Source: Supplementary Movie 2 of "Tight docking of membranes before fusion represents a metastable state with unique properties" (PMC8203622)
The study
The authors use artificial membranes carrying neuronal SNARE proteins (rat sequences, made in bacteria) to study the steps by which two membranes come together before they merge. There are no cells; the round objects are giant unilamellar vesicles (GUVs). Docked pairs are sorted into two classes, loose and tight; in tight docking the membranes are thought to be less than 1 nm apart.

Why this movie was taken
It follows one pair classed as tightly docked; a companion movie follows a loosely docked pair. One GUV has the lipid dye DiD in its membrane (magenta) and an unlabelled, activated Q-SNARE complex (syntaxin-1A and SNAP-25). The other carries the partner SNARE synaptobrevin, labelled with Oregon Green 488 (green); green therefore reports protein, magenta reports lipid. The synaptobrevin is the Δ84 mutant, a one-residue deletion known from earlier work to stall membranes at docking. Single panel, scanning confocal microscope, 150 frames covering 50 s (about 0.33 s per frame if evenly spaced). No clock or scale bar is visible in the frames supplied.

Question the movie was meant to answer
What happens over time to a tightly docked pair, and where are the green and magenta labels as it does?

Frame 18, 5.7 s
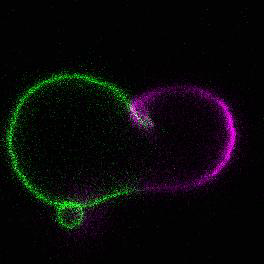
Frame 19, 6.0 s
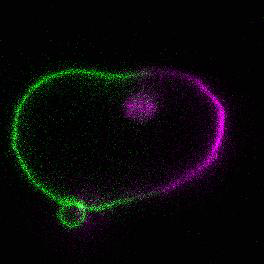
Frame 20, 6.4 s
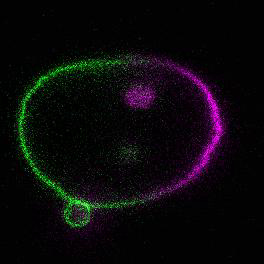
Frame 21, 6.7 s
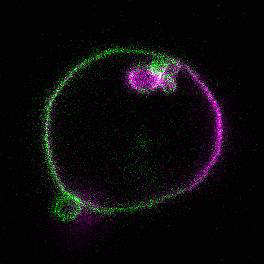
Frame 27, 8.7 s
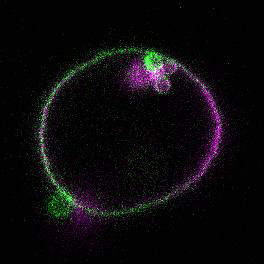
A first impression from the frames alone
The contact opens off-centre and leaves its membrane behind as a flap. Seen: between consecutive frames the lower cleft is replaced by a continuous wall and a wide gap, while at the upper junction a tilted piece carrying both labels projects into the lumen; next frame it is a DiD-rich patch in the lumen. Inference: rather than a central pore expanding and absorbing the contact, the membranes broke or fused near one edge and the tight patch stayed as a coherent sheet. Known: docked yeast vacuoles can fuse at the rim and release contact membrane inside. The edge is also where excluded SNAREs and bending stress would concentrate, so this links to the low synaptobrevin signal in the patch.

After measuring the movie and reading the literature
Fusing vesicles open lopsidedly, stranding membrane inside
In the one filmed merger of two tightly stuck artificial vesicles, the contact was already gone on one side while a double-labelled flap remained on the other, and membrane pieces ended up inside, resembling what is known for yeast vacuoles; how the opening began was not filmed.

The decisive tests are missing: one optical section of one event (1 of 1 filmed tight fusions) cannot show where on the contact disc the hole began, and the scan direction is not given. What follows is limited by that.

Two vesicles sit stuck together with a flat contact about 3.6 um across. For 17 frames nothing changes: the contact keeps its brightness in both colours, its two sides look alike, and no lipid dye reaches the partner's far wall. Then, within one frame, it opens. On the lower side the cleft has become a smooth continuous wall. On the upper side a strip tilted by about 45 degrees and carrying both colours projects inward. One frame later the upper cleft is gone too, and a diffuse dye-rich patch lies in the lumen. Its green-to-magenta ratio, 0.21-0.25, falls between that of the docked contact (0.36-0.38) and plain dyed membrane (0.06). The first reader's description is right.

The reading is partly supported. The strip is about 29 px of a 42-px contact, more than the half a central pore would leave on each side, and no lower stub remains. Against this, the margin is small (0.57 by threshold), and the lower side's lead has reversed by the next frame. A scanning microscope records the two sides about 0.1 s apart, so a fast central opening could look one-sided. A plain before/after splice is excluded, because the upper side had already moved when scanned. I give edge-biased opening with a stranded contact 0.5.

The remnant's later history is less certain than the movie suggests. Far-wall dye jumps between frames 20 and 21 by what its later rate would need about 12 frames to achieve. The figure's stamps, 4.5 then 8.6 s for frames two apart, agree. About 3.5 s appear to be missing, just when the patch became a cluster of vesicles. Some may have been present beforehand out of plane, and my area match failed.

Remnants appear in 2 of 2 filmed fusions, including the loose, hemifused pair, so they do not mark tight docking. The proposed link to SNARE exclusion is untested; contact levels show no side-to-side difference.

The paper prints the flap in Fig. 2b but labels it only 'full fusion'; its Discussion suggests stalks start at the contact edge, without citing this event. Vertex pores in flat contacts and boundary membrane shed into yeast vacuoles are established. This is a candidate example in a minimal SNARE system. Many pairs, imaged fast with the scan axis rotated, would decide it.

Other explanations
1. Central pore made to look one-sided by raster skew (~0.25). The lower rim is ~85-100 rows from the upper one, ~0.1 s if rows were scanned top to bottom (direction not given), so symmetrical retraction could show an upper stub and no lower one. For: the lead is transient. Against: a simple splice of before and after is excluded, because the upper cusp and right vesicle had already moved when scanned (~18 SD at rows 90-97); the flap exceeds a half-contact, by a modest margin.
2. Lumenal bodies were pre-existing vesicles swept in (~0.2 for the first patch; higher for some later bodies). For: a green companion vesicle exists from frame 1; separate green and magenta bodies appear; the bodies look at least as large as a 42-px disc could supply by eye; the patch is less green than the contact. Against: no such object in the in-plane DiD lumen in frames 1-17, and the patch carries both labels. This rival explains the patch, not the frame-18 flap.
3. A hemifusion diaphragm ruptured at its rim (~0.1-0.15). For: known rim preference. Against: no DiD transfer to the far wall in frames 1-20, whereas in Movie 1 hemifusion raises small-vesicle DiD from 8 to 52-67. Brief hemifusion within the last frame would not have had time to show and remains possible.
4. Splice, duplication or compression artefact making the flap (<0.03). No duplicate frames (minimum difference 5.99), and Fig. 2b shows the same flap. The time jump is later, at 20-21.

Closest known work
Nearest: PMC8071795 (opened), review: vesicles docked by an extended flat contact zone have their fusion pores at its curved edge (vertex), with cryo-tomography examples and a model that attracts a pore to the vertex. Same: off-centre opening of a flat contact. Differs: simulations and nanoscale EM. What is left as new: only a filmed candidate example in a purified neuronal-SNARE GUV pair, with a flap at one side.
PMC6299085 (opened): in yeast vacuoles, fusion at the vertex ring excises the boundary membrane into the lumen (citing Wang 2002 Cell, not opened). Same: contact membrane left inside. Differs: living organelles; a ring, not one side.
PMC11498936 (opened): endosome fusion modes; restates vertex fusion with release of boundary membrane.
PMC11365115 (opened): theory; pores prefer the rim of a hemifusion diaphragm. Differs: a single-bilayer diaphragm.
PMC5374201 (opened): SNARE GUV-GUV fusion and hemifusion; cites Jahn and Scheller's proposal that lipid strain at the edge of an extended docking zone starts fusion; no remnant in the passages read.
PMC5986196 (opened): earlier loose/tight docking work; no opening geometry in the passages read.
PMC2715897 (opened): model of SNARE adhesion patches between GUVs; adhesion, not opening.
PMC2849057 (Nikolaus 2010, GUV diaphragms): could not be opened, so overlap with it is unknown.

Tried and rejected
Splice or duplicate frame as cause of the flap: rejected.
Matching remnant area to contact area: failed, and so gives no support. Automatic ring fits were unstable (radius 7.6-9.8 px where the picture suggests ~14), and the in-plane contact chord is only a lower bound on its diameter. Two-circle overlap (half-chord 12 px) disagreed with the visible kinks (~21 px); adhered vesicles are not intersecting spheres, so I used the kinks, and the 42-px figure carries that uncertainty.
Warning change in the contact or one-sided SNARE level before opening: none seen.
Using Movie 1 to locate opening: opening falls between frames; its first 5 frames are one repeated still.
Literature on electrofused GUVs with trapped contact membrane: two searches gave no open paper on it.

